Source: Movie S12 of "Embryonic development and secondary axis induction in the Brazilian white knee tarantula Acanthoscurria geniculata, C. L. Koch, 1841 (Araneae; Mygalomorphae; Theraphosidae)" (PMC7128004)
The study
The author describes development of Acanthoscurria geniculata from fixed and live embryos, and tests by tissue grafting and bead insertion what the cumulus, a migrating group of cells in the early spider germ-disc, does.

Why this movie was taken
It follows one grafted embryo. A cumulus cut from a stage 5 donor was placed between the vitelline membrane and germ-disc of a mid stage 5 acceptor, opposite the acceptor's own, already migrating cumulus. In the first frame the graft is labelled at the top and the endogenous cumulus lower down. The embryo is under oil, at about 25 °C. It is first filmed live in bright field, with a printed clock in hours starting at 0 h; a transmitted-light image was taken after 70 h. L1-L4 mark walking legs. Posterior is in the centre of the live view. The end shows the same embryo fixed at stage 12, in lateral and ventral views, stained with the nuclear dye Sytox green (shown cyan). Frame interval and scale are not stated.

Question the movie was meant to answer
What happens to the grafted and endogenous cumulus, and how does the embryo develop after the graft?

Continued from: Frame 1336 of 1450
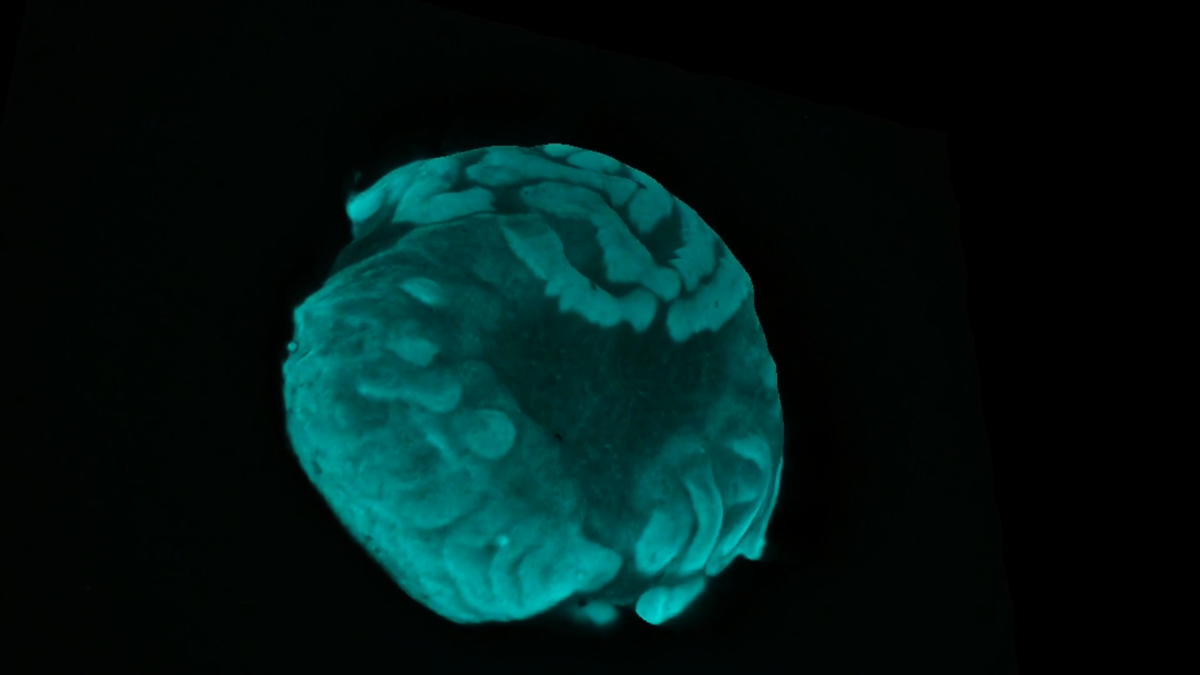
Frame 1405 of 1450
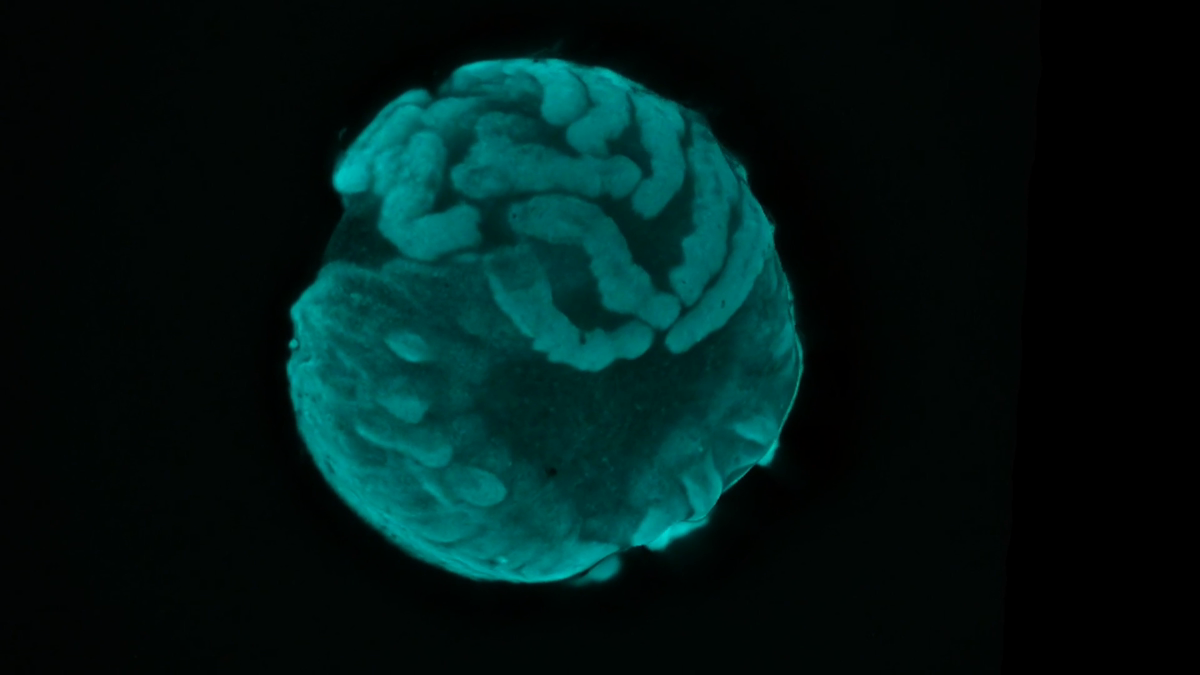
The fixed embryo is only turning, but bringing its head end forward reveals the leg-bearing prosoma of this axis more completely. On the flank with misshapen posterior lobes, the Sytox-dense legs now fan out as about four separate limbs, probably L1-L4, with a shorter limb ahead that may be a pedipalp. Several of their tips meet those of the opposite legs near the midline, so whatever disturbed this flank behind L4 spared its leg-forming segments.

The other flank is less simple. Three long legs are clear, but a sharply bent, blunt limb lies outside them, toward dorsal. It is probably a folded limb of this same row, because the earlier lateral view showed a broad, sparsely nucleated dorsal field separating the limbs of the two axes on this side. Whether it is a leg or a pedipalp, and so the exact leg count here, remains uncertain.

Constrictions behind some rounded tips persist, fitting joints between podomeres, whereas much of the jagged outline smooths with angle and is probably a reconstruction effect. The posterior lobes shorten only by rotating away.

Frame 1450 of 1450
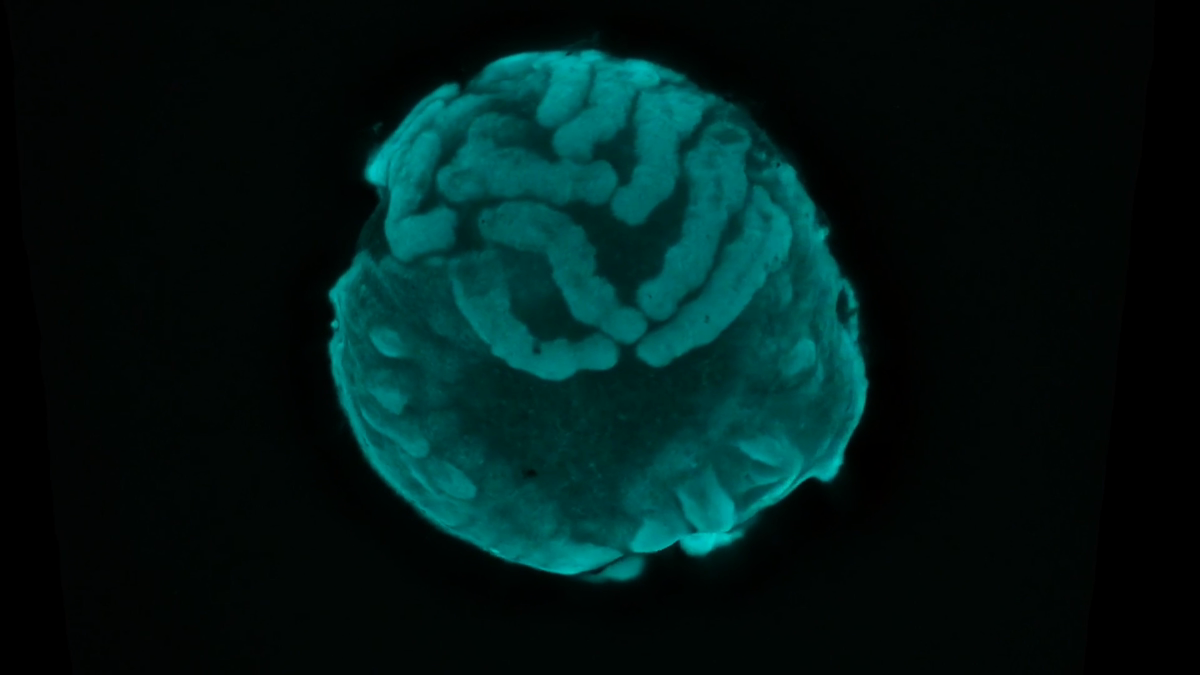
The fixed embryo is only turning, but it now shows the flank with misshapen posterior lobes almost face-on, and that half looks more ordered than I had suggested. Behind its hindmost leg and a limb-free stretch sits a small rounded bud, roughly level with the first bud opposite. About three lobes follow toward the posterior, one pointed and one finger-like, so both halves may carry four serial units, with those nearest the posterior distorted. Segmentation itself may therefore have been intact on both sides, and the fault may lie more in later shape. Because the other axis is distorted in the same mirror-image way, its cause probably acted on the dorsal side that the two irregular halves share. The first bud lies at a distance from the wide yolk gap similar to its partner's, as expected of halves parted by the ventral sulcus.

Taken with the live labels, two bilateral leg sets best fit a grafted cumulus that was sufficient to dorsalise the opposite side and split the germ band. The donor cells' fate, and their signal, remain unseen, and the bent outer limb is probably part of this axis but not yet named.

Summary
A tarantula germ-disc is a cell sheet on yolk whose radial symmetry is broken by the cumulus. In other spiders, cumulus cells release Dpp at the disc rim, turning the overlying ectoderm dorsal (PMC5574703) and placing ventral tissue opposite. Here a donor cumulus gave the disc a second possible source. At 0 h the two cumuli lay at opposite edges. By 13–18 h both had lost their compact outlines, and yolk became plainer beside each site, though yolk exposure alone did not mark dorsal fate. From about 32 h, limb buds formed on the flanks between the cumulus sites. By 70 h each flank carried two facing rows of legs around a common posterior. Between 70 and about 109 h the buds lengthened until tips of facing rows nearly met. Fixed at stage 12, Sytox-stained nuclei show two heads separated by sparsely nucleated, probably dorsal, yolk. One ventral view of each axis shows facing leg rows and opisthosomal halves parted by a probable ventral sulcus, and the two axes are close to mirror images.

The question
The movie answers the developmental outcome clearly and the fate of the cumuli only partly. The embryo formed two germ bands joined at the posterior, each with paired legs: the labels at 70 h (frames 415–439) show L1–L4 in both rows on one flank and L3–L4 on the other, and the fixed views show two heads (frames 760–886) and facing leg rows on each axis (frames 1105 and 1450). This best fits the graft inducing a second dorsal side. Both cumuli disappear as distinct masses by 13–18 h (before frame 145), but dispersal, integration and death cannot be told apart here; in other work, imaged and labelled cumulus cells disperse after migrating and end up in the opisthosoma (PMC9574639). One embryo, with no control graft, lineage label or pMad stain, cannot show the signal or exclude a wounding effect.

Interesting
First, each axis has one half-opisthosoma with neat serial buds and one with misshapen posterior lobes, and the two misshapen halves are nearly mirror images that probably border the same dorsal side (frames 955 and 1285). At 70 h the smoothest, banded tissue lay toward the host end and scattered patches toward the graft end, so the irregular side may be the graft's, but that is a guess. I am fairly sure of the mirror pattern, not of its cause; marking the graft side and engrailed staining of several twins, with sham-grafted controls, would separate patterning faults, buckling and injury.

Second, sparse nuclei lie between the leg rows as well as between the opisthosomal halves (frames 1105 and 1450), with the legs reaching across. Both axes thus seem to part along their ventral midlines within one egg, and each dorsal field is bordered by halves of two different bodies. If so, dorsal closure might join one axis to the other. The layout is fairly clear, its outcome is not; filming labelled nuclei in twinned embryos through inversion and closure would test this.

Third, both axes form several matching structures although the host cumulus had a head start. The disc may tolerate delayed dorsal signals. This is tentative, because the donor's age within stage 5 is unknown and the axes were not measured; grafting at graded delays, with pMad staining and axis measurements, would find the limit.

